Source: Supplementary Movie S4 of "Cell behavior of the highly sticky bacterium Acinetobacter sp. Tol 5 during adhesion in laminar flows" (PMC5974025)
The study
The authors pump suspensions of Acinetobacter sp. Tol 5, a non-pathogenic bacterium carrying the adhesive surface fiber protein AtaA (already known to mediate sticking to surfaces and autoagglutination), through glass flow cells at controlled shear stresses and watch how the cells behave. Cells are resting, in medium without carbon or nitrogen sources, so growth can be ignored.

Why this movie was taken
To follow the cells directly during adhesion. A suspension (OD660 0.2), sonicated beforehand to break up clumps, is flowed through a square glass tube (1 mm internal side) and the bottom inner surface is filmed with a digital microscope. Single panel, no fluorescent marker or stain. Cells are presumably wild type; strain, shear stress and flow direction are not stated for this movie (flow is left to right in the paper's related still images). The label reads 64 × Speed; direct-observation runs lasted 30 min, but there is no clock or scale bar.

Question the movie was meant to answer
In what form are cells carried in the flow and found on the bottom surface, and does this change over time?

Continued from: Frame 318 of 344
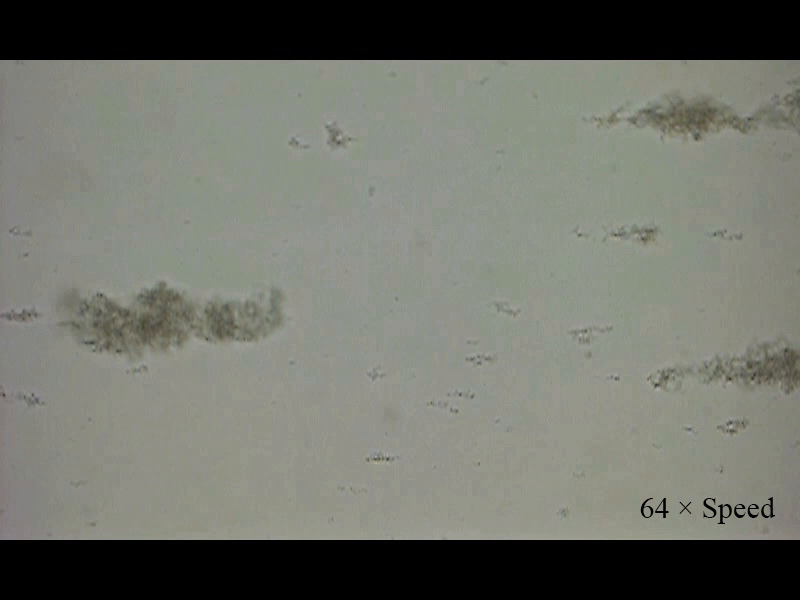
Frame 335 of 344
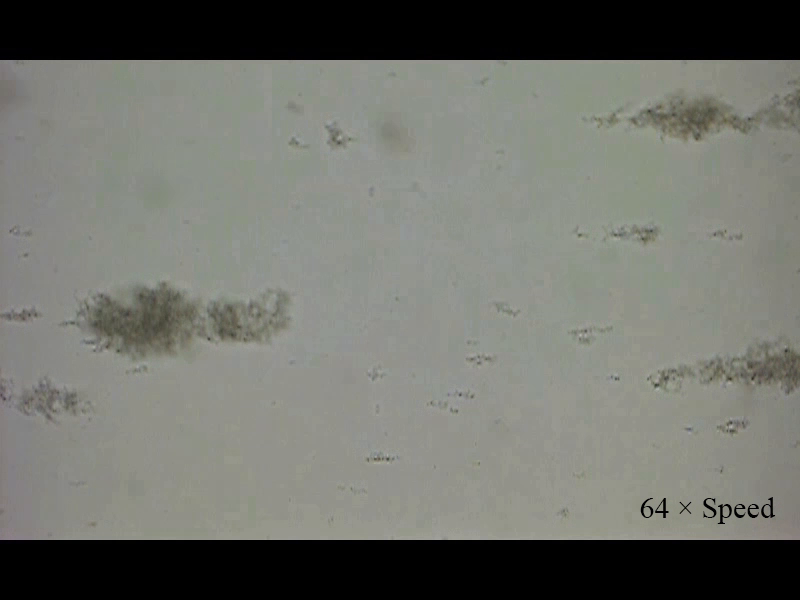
Tol 5 aggregates have started another build-up site: a small attached cluster at the upstream edge, below the left mass, catches a clump several times its size. The cluster is unchanged through the first half of the interval, then the clump is there between two closely spaced views. Unlike the arrivals on the left mass, it is sharp almost at once, so it probably travelled close to the glass, within reach of the cluster's AtaA fibers. It then lengthens and loosens downstream, as flow probably draws out its cell–cell links. A small seed can thus still capture, so a raised aggregate may help but is not required.

The blurred clump at the left mass's upstream tip is not lost. In the next view the tip is clear and the upper notch of the mass, a little way downstream, is suddenly filled, and it stays filled through the interval. The clump probably slid or rolled along the mass and lodged in the notch. At the very end the whole body darkens by about a seventh in one step and is still dark in the last view, probably because another clump has been caught on top. Its tail, both right-hand masses and the other small clusters hold.

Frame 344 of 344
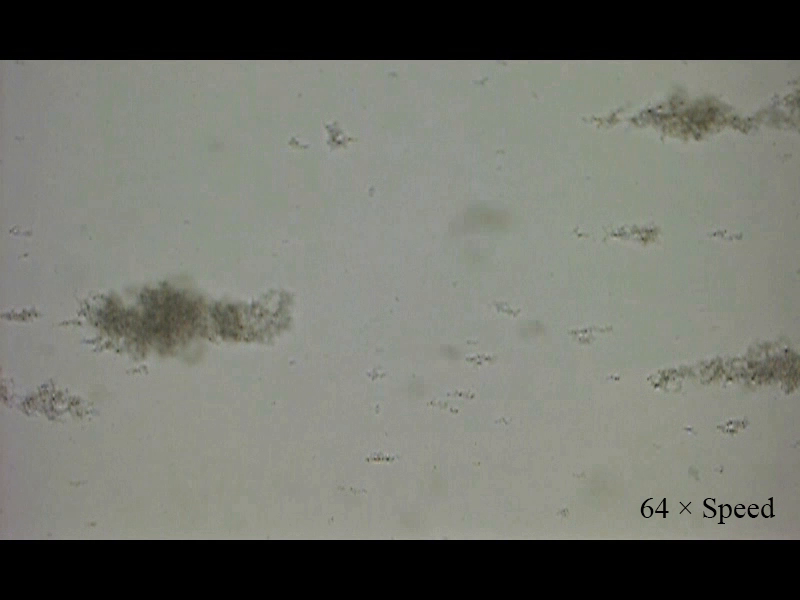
Tol 5 aggregates keep adding to the left mass, while the rest of the wall holds. The cells that darkened this mass at the end of the last interval stay: in the first view after it the dark core has moved from the upstream flank to the middle and downstream part, slightly denser, and it remains there to the end. A passing clump would have been gone by the next view, so this one was probably caught, then rolled or was dragged downstream over cells already held by AtaA–AtaA contacts. The upper notch clears only slowly. Late on, soft lobes appear on the upper and lower downstream flanks and are still there in the last two views. These are probably cells caught high above the glass, although the movie ends too soon to show whether they hold.

The newly enlarged cluster at the upstream edge keeps its position and sharpens slightly, as expected if its cells are settling toward the wall. Both right-hand masses and the small clusters persist.

Blurred aggregates are still crossing at the end. Over the whole movie, the wall goes from sparse specks to small clusters to a few large masses built mainly by whole-clump capture, leaving most glass bare. Single cells may also arrive, but this view cannot resolve them.

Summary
Tol 5 cells appear to re-clump after sonication, and flow carries the clumps past cells already held on glass, presumably by AtaA. If the movie spans the full 30 min, one frame is about 5 s. At frames 1–2 the wall shows only sparse specks; frame 3 is unreadable. By frames 45–46 (about 4 min) small clusters hold while blurred clumps pass above. From frame 51 clumps lodge on attached clusters, mostly downstream, building an upper-left cluster and, through frame 218 (19 min), two right-hand masses in abrupt steps. Between frames 261 and 272 (about 23 min) a small upstream cluster becomes a third mass, which gains clumps through frame 344. Another seed enlarges at frame 329 (about 29 min). Flow stretches caught clumps, moves some along the mass, presses some toward the glass and breaks some links. Resting cells cannot produce this by growth. Many clumps pass uncaught, most small clusters barely change, and most glass stays bare.

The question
Largely answered. Cells are carried first as many small bodies and later as fewer, larger aggregates. From frames 14–25 to 90–132, small moving bodies per view fall about fivefold or more, while the area of the largest tenth rises severalfold; both then stay roughly level to the end. The trend starts before the field shift at frame 46, so refocusing alone does not explain it, although blur inflates the sizes of high clumps and losses to the wall could remove some small bodies. On the wall the form changes from separate specks (frame 1) to small clusters (frame 46) to a few large masses built mainly by whole-clump capture (frames 89, 272, 335). The view cannot show whether specks are single cells, whether single cells keep arriving unseen, or where clumps formed.

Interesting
1. Upstream footholds outlast the links to their masses. Links part downstream of seeds that stay put at frames 62, 94, 102, 160, 169 and 298. Cell–glass contacts may be stronger than cell–cell contacts, or the foothold may simply feel less drag. The pattern is clear, the cause moderately sure. Test: raise shear stepwise and measure both forces with single-cell and cell–cell force spectroscopy.

2. Few seeds grow. Neighbouring small clusters stay unchanged from frame 218 to 344 while one becomes a mass. Height, passing lanes, chance, or disturbed flow behind a clump (companion Movies S2 and S3 are titled altered flow and twin vortex) could explain this. The pattern is clear, the cause uncertain. Test: map cluster height by confocal imaging, track clumps at real-time speed, and compare captures with a random model.

3. Once clusters are established, bare glass gains only a few small specks although clumps keep passing; the large captures begin beside cells already attached, even at the upstream edge at frame 291. Clumps may travel too high to touch glass, or attached cells may capture better than glass. Pattern moderately sure, cause uncertain. Test: compare capture on bare and cell-coated glass, using wild-type and ataA-deletion cells.

